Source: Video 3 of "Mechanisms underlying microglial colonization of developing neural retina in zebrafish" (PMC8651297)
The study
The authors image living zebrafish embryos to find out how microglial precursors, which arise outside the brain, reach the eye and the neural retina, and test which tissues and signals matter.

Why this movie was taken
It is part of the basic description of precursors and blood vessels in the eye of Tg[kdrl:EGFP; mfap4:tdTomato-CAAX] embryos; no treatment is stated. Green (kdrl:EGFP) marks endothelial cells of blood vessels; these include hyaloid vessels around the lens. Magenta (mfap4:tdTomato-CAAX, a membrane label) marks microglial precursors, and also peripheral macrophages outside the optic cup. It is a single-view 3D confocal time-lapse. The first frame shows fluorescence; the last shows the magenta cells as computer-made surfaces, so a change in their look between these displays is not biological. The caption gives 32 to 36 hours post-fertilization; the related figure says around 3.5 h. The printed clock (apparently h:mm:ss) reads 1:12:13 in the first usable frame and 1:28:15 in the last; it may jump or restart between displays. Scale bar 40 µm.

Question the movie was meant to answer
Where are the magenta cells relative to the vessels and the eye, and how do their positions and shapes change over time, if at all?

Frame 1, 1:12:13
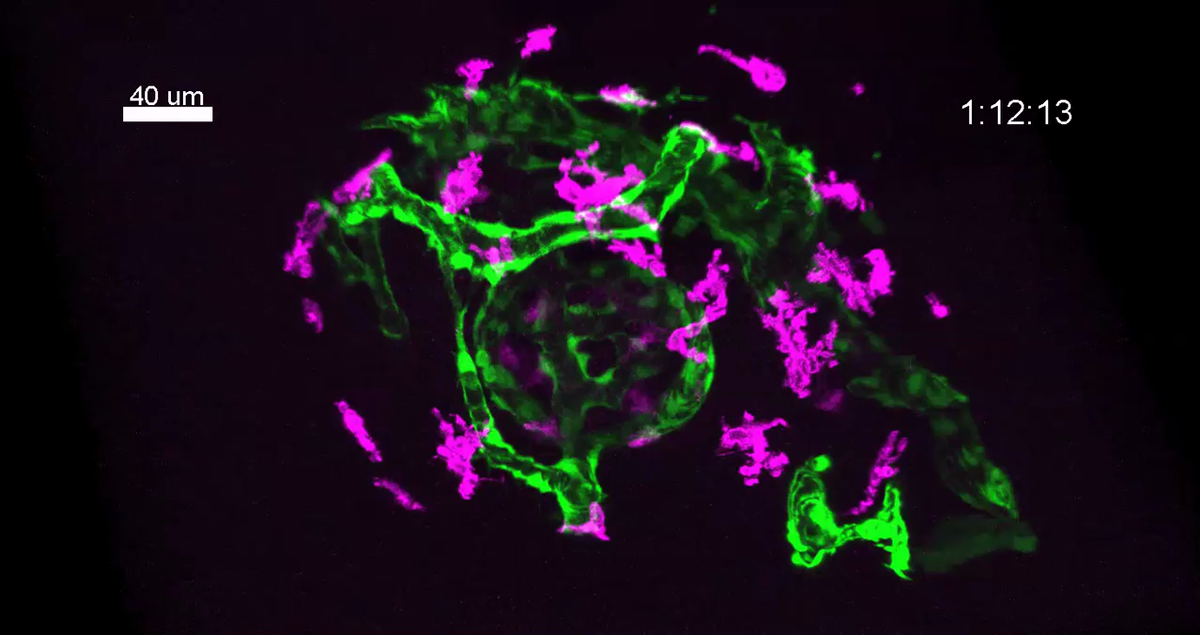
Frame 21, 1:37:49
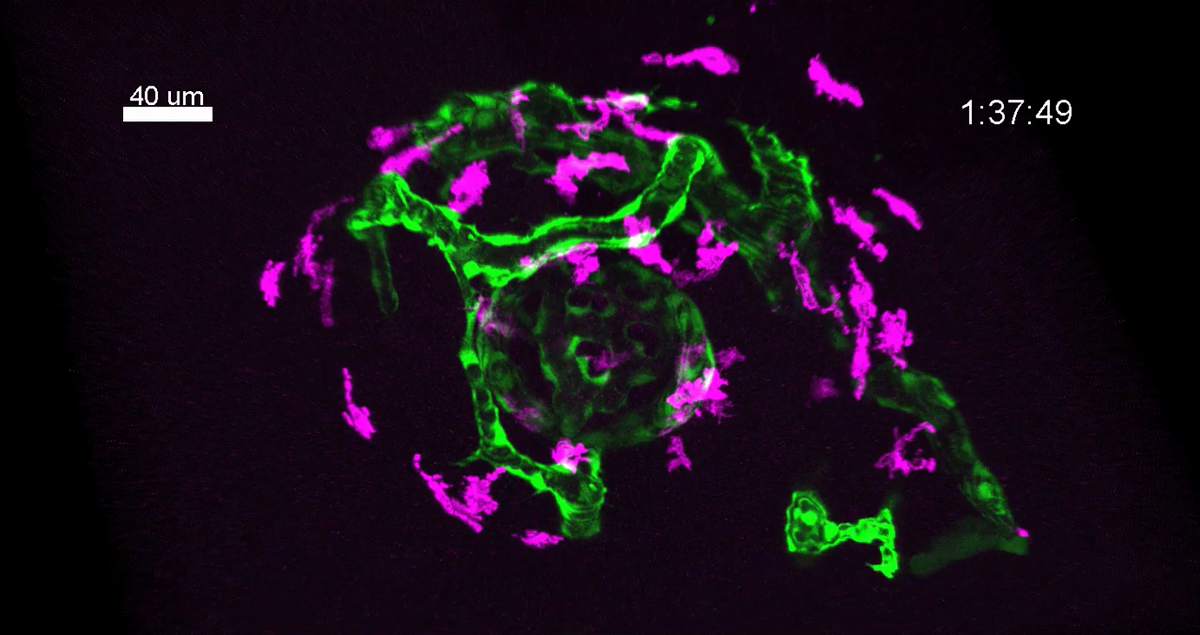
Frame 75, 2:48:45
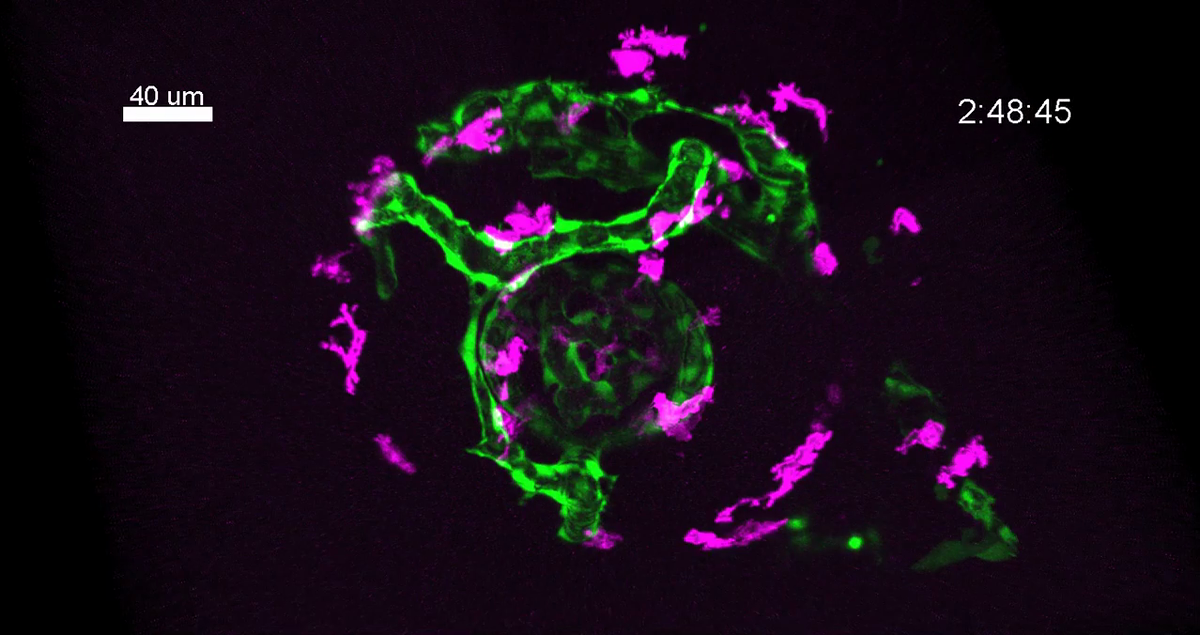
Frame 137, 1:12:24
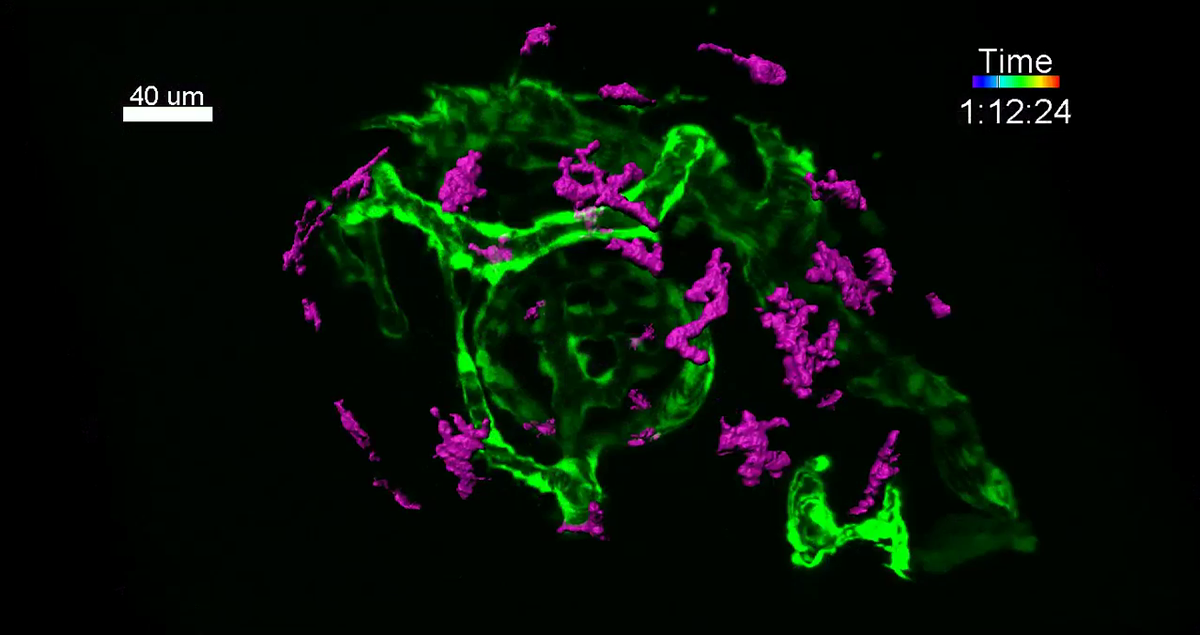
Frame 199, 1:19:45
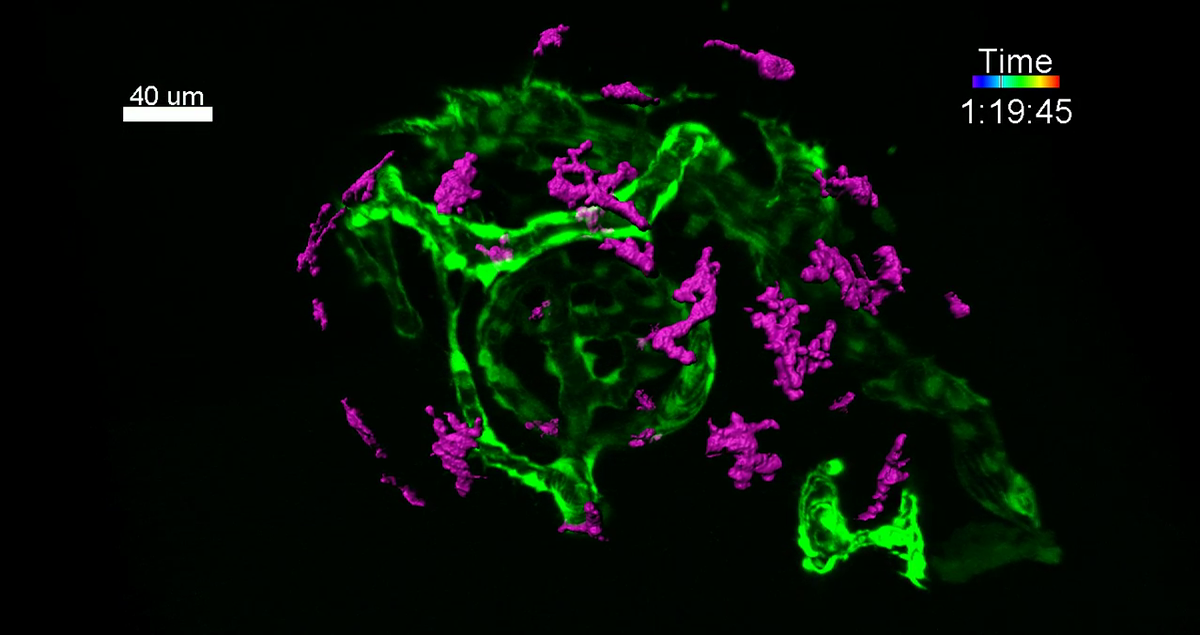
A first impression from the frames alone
One sector of the lens rim is a recurrent macrophage hotspot, a possible second route besides the stalk. Seen: in almost every sampled view from about 1:31 to 3:51, one or more bright mfap4 cells overlap or abut this same rim sector. They are spiky at 1:31, compact at 1:37, straddling the rim at 2:11, flattened at 2:48, spread inward at 3:12 and back at the rim at 3:51. The opposite rim is occupied more briefly. At 1:28 the turning view shows a compact cell here staying with the rim endothelium and a second cell farther out. Known: the choroid fissure is the expected entry route. Inference: repeated occupation of one sector could mean a local attractant, an adhesive patch, or passage over the lip of the optic cup between lens and retina. Turnover of different cells and projection overlap are alternatives.

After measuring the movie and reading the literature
Busy lens edge mixes two layers of cells
One side of the lens edge in this one fish embryo does look busier with immune cells, but at the one moment when depth can be checked the picture stacks a cell near the eye's outer surface over a cell lying with the lens vessels, so it gives no evidence for a second way in.

The test that would decide this, depth of the rim cells through time, cannot be run on the file: a turning view exists for only 1 of 22 images. A pooled count over embryos could not be run either. What follows is limited to one embryo.

At 32-36 hpf, macrophage-lineage cells lie in two places near the zebrafish lens: peripheral macrophages outside the optic cup, and microglial precursors on hyaloid vessels between lens and retina, which the paper says came through the choroid fissure. A lateral projection stacks the two. Does crowding at one sector of the lens rim hint at another way in?

The crowding is partly real. Of 22 distinct images about 8 minutes apart, bright cells cover the side opposite the vertical vessel in 18, and the opposite side in 5. But the bias covers the whole right half, dorsal as much as ventral, with gaps. When runs of 4 to 11 images are rotated at random, to respect the slow movement of single cells, chance gives as strong a sector in 5 to 19% of trials. A preferred spot is not established.

Where depth can be read, two cells share the sector at 1:20-1:28. One, compact, stays with the lens vessels; one, long and bright, swings out to about the level of the superficial vessels. In front view the long cell covers vessels, while vessel signal lies over the compact one. In the next image the spiky cell that began the first reader's account lies mostly in front of the rim vessels. In the authors' renderings, the bulk of the bright rim cell is missing at 2 of 3 later times (1:44, 2:16), though the raw panels show it. That it was removed as an outside cell is my inference.

Evidence against my reading: the authors colour some cells on this rim side as ocular at 3 of 3 later times, and at 3:36 the bright cell itself is ocular. Two ocular pieces at 1:44 may belong to the bright cell. Brightness runs the wrong way at the rim. So ordinary hyaloid-associated precursors are part of the hotspot and may be most of it later.

Passage of one outer cell over the cup lip would join these facts, but its track is ambiguous at frames 35-53, and the paper states that peripheral macrophages did not cross the ciliary marginal zone. I give it about 5%. Stills of other embryos show rim cells at varied angles; neither other movie can test the point.

The finding is best seen as the paper's two known cell groups overlapping in one view. The original z-stacks from 1:36 to 3:51, with lens and cup margin marked, would decide.

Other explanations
(1) Ordinary hyaloid-associated precursors spread round the lens: fits the compact cell at 1:20-1:28 and yellow cells on this side at 3 of 3 later printed times; certainly part of the mixture, main cause about 0.3 early, 0.5 late. (2) Entry over the optic-cup lip: for, 1 bright cell can be followed tentatively from outer position (frame 10) to rim, to lens face (90) and to a cell coloured ocular at 3:36; against, 8-min steps, ambiguous identity at frames 35-53, no later depth, and the paper states peripheral macrophages did not cross the ciliary marginal zone. About 0.05. (3) Local attractant or adhesive patch: needs pooled embryos and 3D occupancy, which could not be run; in this embryo p is 0.05-0.19, and still images of other embryos show rim cells at varied angles, by eye (left and upper right at 36 hpf; left, ventral and dorsal at 34 hpf). About 0.07. (4) Display alone: repeated frames inflate apparent persistence but the cells are real.

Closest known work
Nearest: PMC8651297, the source paper (opened, passages and figures): same embryo, hyaloid-associated precursors round the lens plus peripheral macrophages outside; it reports no angular preference in what I read and denies marginal-zone entry. Left as new: only an unproven right-left bias in one projection. PMC4406013 (opened, passages): zebrafish superficial and hyaloid vessel anatomy; no macrophage result in the passages returned. PMC13742673 (opened, abstract only available): optic fissure as primary entry site for myeloid cells in embryonic mouse retina; other species. PMC5538646 (not opened, search abstract): quail microglia enter from the pecten base and optic nerve head.

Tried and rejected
Brightness as a depth gauge: lens-bed cells were dim (p90 77-91), but the lens-level rim cell sampled 248 and the outer elongated cell 215, the wrong order. Automated blob tracking through the turn: surfaces merged and split, so depth was read by eye. The frame-by-frame shuffle (p<0.001) ignores persistence of the same cells. Digital registration of the figure to the movie was impossible because figure files are not in the sandbox. Four searches returned no report of a lens-rim hotspot. My first version called the finding an artefact; that was too strong, because ocular cells are coloured on this rim side at 3 of 3 later printed times.

